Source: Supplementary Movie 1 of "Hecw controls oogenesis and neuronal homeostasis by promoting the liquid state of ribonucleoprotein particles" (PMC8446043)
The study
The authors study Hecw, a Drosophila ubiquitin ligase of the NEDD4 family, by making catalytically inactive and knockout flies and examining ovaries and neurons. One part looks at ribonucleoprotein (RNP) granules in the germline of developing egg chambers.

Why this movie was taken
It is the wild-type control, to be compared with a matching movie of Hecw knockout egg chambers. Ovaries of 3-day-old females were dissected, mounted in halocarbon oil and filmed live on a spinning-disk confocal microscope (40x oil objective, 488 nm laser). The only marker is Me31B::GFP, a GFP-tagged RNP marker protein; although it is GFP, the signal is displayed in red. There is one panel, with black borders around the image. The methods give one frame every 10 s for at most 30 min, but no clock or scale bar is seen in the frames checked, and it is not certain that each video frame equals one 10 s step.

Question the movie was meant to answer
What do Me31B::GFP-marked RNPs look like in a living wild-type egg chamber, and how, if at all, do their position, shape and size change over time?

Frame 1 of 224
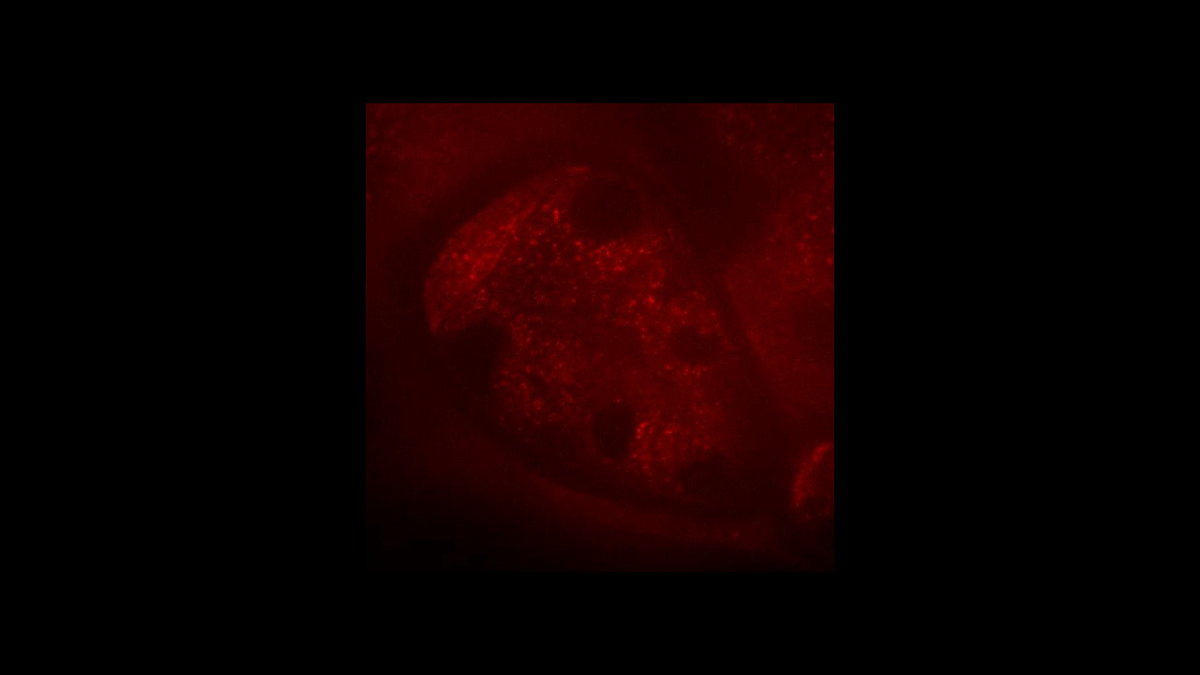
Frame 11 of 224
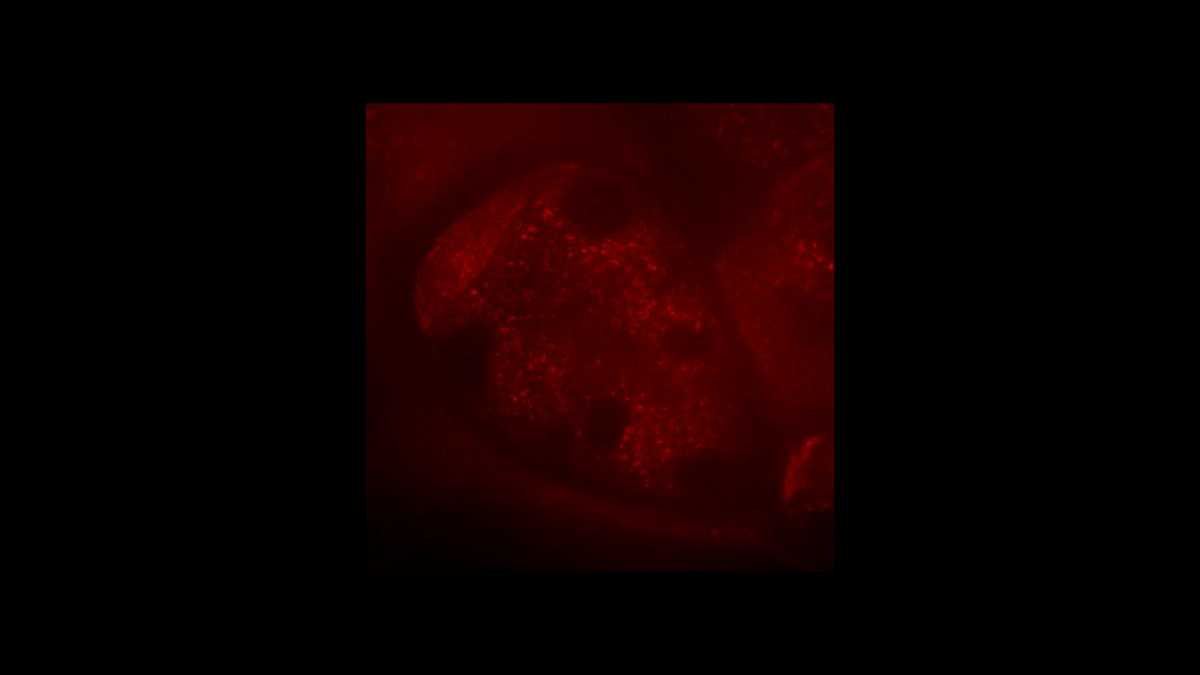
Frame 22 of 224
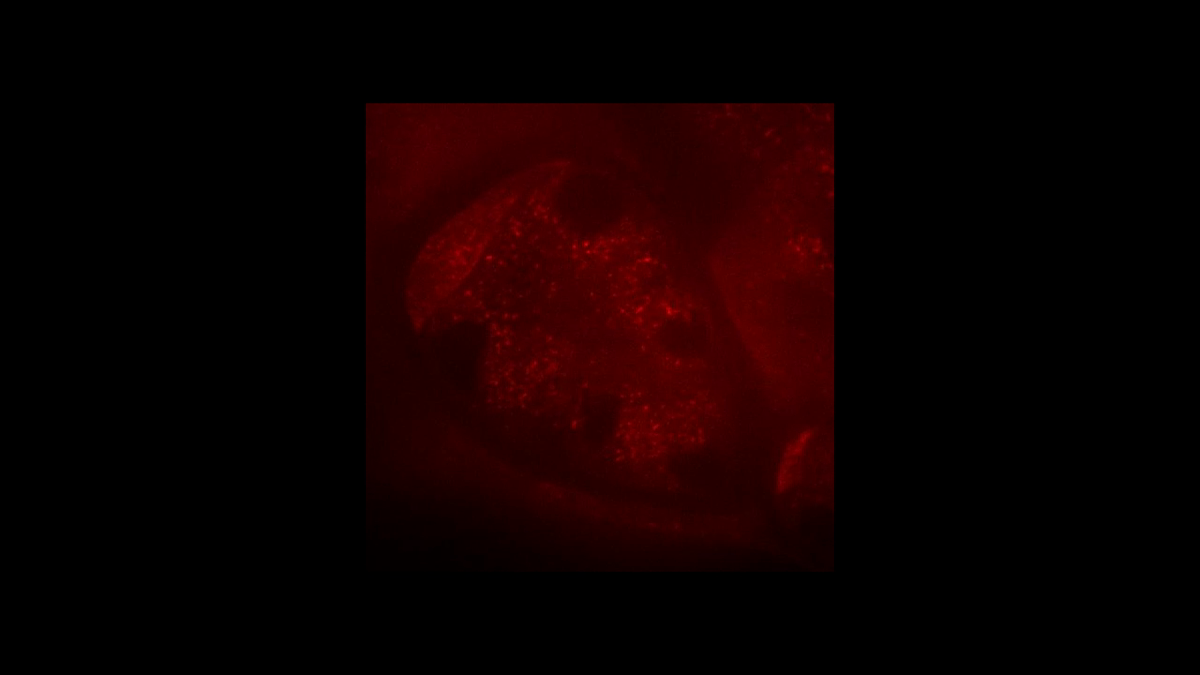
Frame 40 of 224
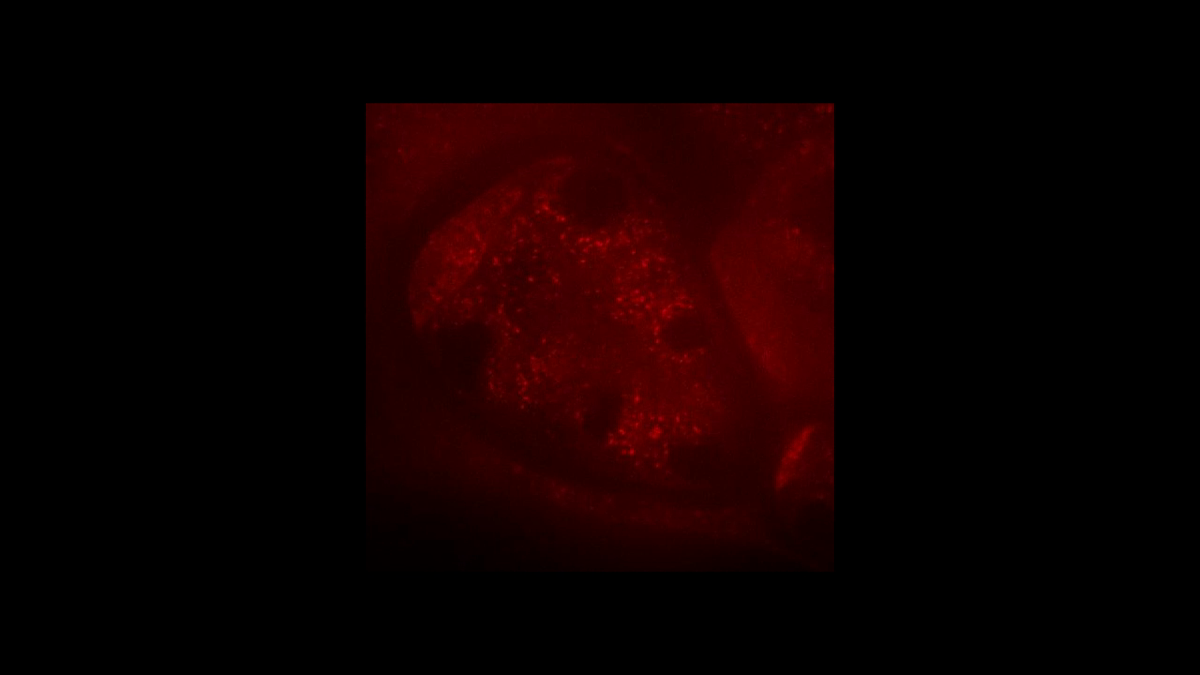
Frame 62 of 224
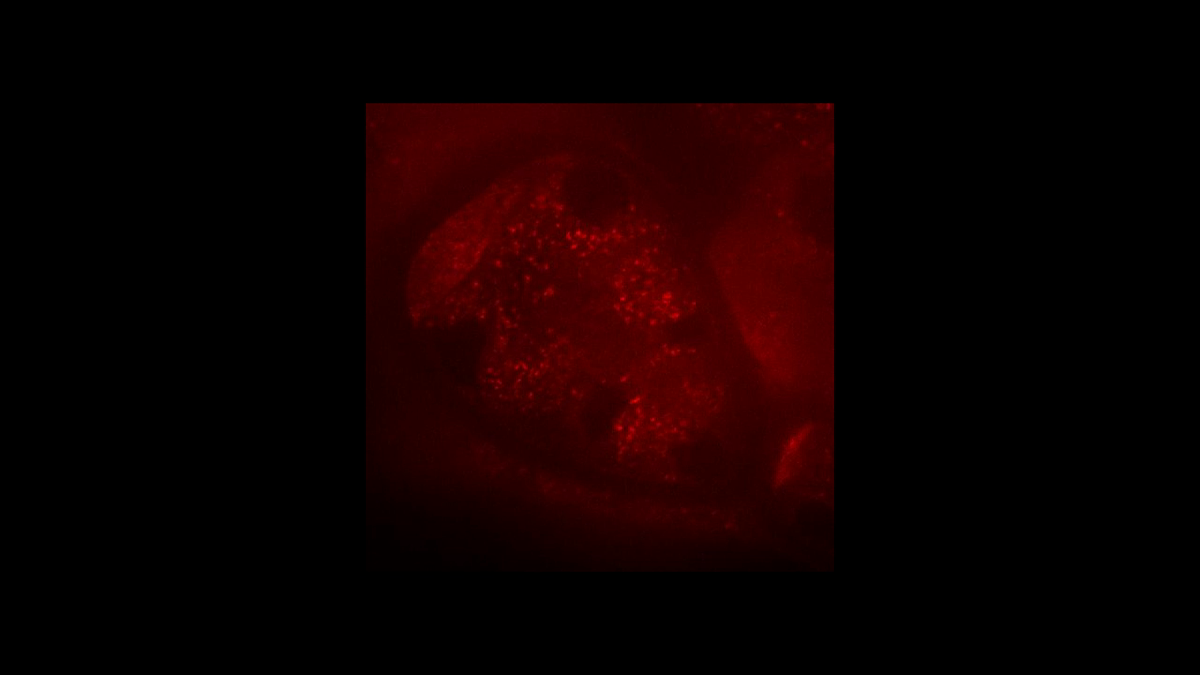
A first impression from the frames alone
Granules gain Me31B without falling in number or widening clearly. Seen and measured in my notes: the brightest granules gain about twofold over a nearly steady diffuse pool, while count and apparent width stay roughly constant. Pure coalescence should reduce the number, so recruitment from the diffuse pool or denser packing fits better. Width is limited by optical resolution, so volume could still grow. Dissection, oil, hypoxia or illumination may drive it; from other work, Me31B-type granules enlarge under stress. If so, the control is itself a changing baseline for the knockout.

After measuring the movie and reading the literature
Fly RNA granules brighten while being filmed
In one control movie of one fly egg chamber, the brightest RNA-protein granules become over twice as bright without looking wider, and 61% of 459 followed tracks brighten; but the number of detectable granules probably falls, and the paper already plots granule growth during filming.

Me31B marks germline RNA-protein granules related to P-bodies. The first reader saw granules brighten with steady number and width, and inferred recruitment of diffuse Me31B. What that inference most needs, full-volume intensity and dark controls, cannot be tested here; and the steady number, which can, came out against it.

The brightening is real in this one chamber. Contrast of the top 30 granules rises 2.3-fold while diffuse cytoplasm and dark corner stay level, without saturation. Width is essentially unchanged by FWHM and half-maximum area, though autocorrelation widens 4%.

Counts go up, down or nowhere with threshold. Artificially brightened start frames predict 225-263 granules above one threshold; 175 are present, and relative-threshold count drops from 205 to 137. About a third of detectable nurse-cell granules have probably merged, dissolved or left the plane. The small oocyte region does not share this fall, and focus could explain part of one index.

Of 459 tracks lasting 20 or more frames, 61% brighten and 39% do not. The average gain, 0.44% per frame, matches the ensemble; it flips sign in reversed time and disappears into noise when the trend is removed. The median is close to the mean, so rare abrupt fusions do not explain it. Long tracks are a minority and may repeat granules. Average gradual gain is seen; its source is not. Absorbing particles too small to see would look the same, and the diffuse pool would fall only 3.5% if it supplied everything.

Focus is a serious rival, since tissue shifts and edges change in conflicting directions. Blurring end frames makes granules far wider than they are at the start, which argues against it without excluding it.

The knockout movie also brightens, with widening, but its relative count falls about as much as wild type. No other wild-type movie confirms the rise: two are bleached and one is short and saturated.

The paper already reports the core. Supplementary Fig. 5c plots ex vivo coarsening in both genotypes, and Methods limit filming to avoid stress. So the moving baseline is known to its authors. What remains is a caution: size there came from one fixed threshold, and in my video brightening without widening takes thresholded area from 23.5 to 38.5-46 px, against 42.8 observed. Whether that affects their raw data is untested.

Related condensation is known ex vivo in fly ovaries and under imaging stress in worms. The trigger here is untested. I rate this a reported phenomenon with a narrow measuring caution from one movie per genotype.

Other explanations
(1) Coalescence alone, including fusion with unresolved particles, about 0.15. For: fusion is reported, number probably falls, strong up-steps slightly exceed down-steps. Against: visible excess rises x1.7 and the gain is mostly gradual; absorption of unresolved particles would look identical.
(2) Focus or optical depth, about 0.15. For: tissue shifts; left oocyte edge sharpness 0.076 to 0.153, though granules lie in that window; right edge dips to 0.097 and returns; blur partly restores the number index. Against: small-chamber edge gets blunter (0.101 to 0.083), right edge ends as it began (0.122, 0.125); blurring end frames to a peak of 68 widens area to 44 px whereas start frames, at a peak of 50, measure 29. Gaussian blur is only a rough stand-in for defocus. The track rate is positive in all three thirds.
(3) Display, laser or saturation change, about 0.03. Against: corner and diffuse flat. For: neighbouring oocyte brightens 8-12% while other tissue dims 69 to 60, so illumination or depth is not perfectly even.
(4) Denser packing with no added protein, about 0.02. Integrated excess should then not rise; below resolution, width cannot decide.

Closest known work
Nearest: PMC8446043 (source, opened): the same movie type, growth already plotted as thresholded area. Left as new: brightness separated from width, count tested, tracks followed, in one movie.
PMC9434235 (opened): imaging-associated stress in C. elegans; after 60-90 min on the slide CGH-1 (Me31B orthologue) and CAR-1 condense. Same kind; different animal, more granules instead of brighter ones, slower.
PMC10368696 (opened): fly egg chambers 2.5 h ex vivo without insulin accumulate oskar mRNA in P-bodies. Same tissue; fixed, no tracking.
PMC11772875 (opened): Me31B-GFP nurse cells filmed 30 min in halocarbon oil; fission but no fusion at ER exit sites, suggests growth from individual RNPs or proteins; larger P-bodies on starvation. No intensity trend in passages read.
PMC8555633 (opened): Me31B-GFP P-bodies in mature oocytes round up, fuse and split over 30 min; other stage.

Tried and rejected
Low fixed-threshold counts (negative peaks equally frequent). FLIP movies as repeats (bleaching). Edge sharpness as a clean focus monitor (three edges disagree). Steady diffuse level as evidence for recruitment (expected loss too small). A contrast in number between genotypes: dropped, since relative counts fall about a third in both. A combined simulation and tracking script returned nothing and was rerun as checks. Timing: 224 frames at 10 s would be 37 min and 360 would be 60 min, beyond the stated 30 min, so rates are given per frame only. Eight searches, which match titles and abstracts only, found no report of brightening at constant width.

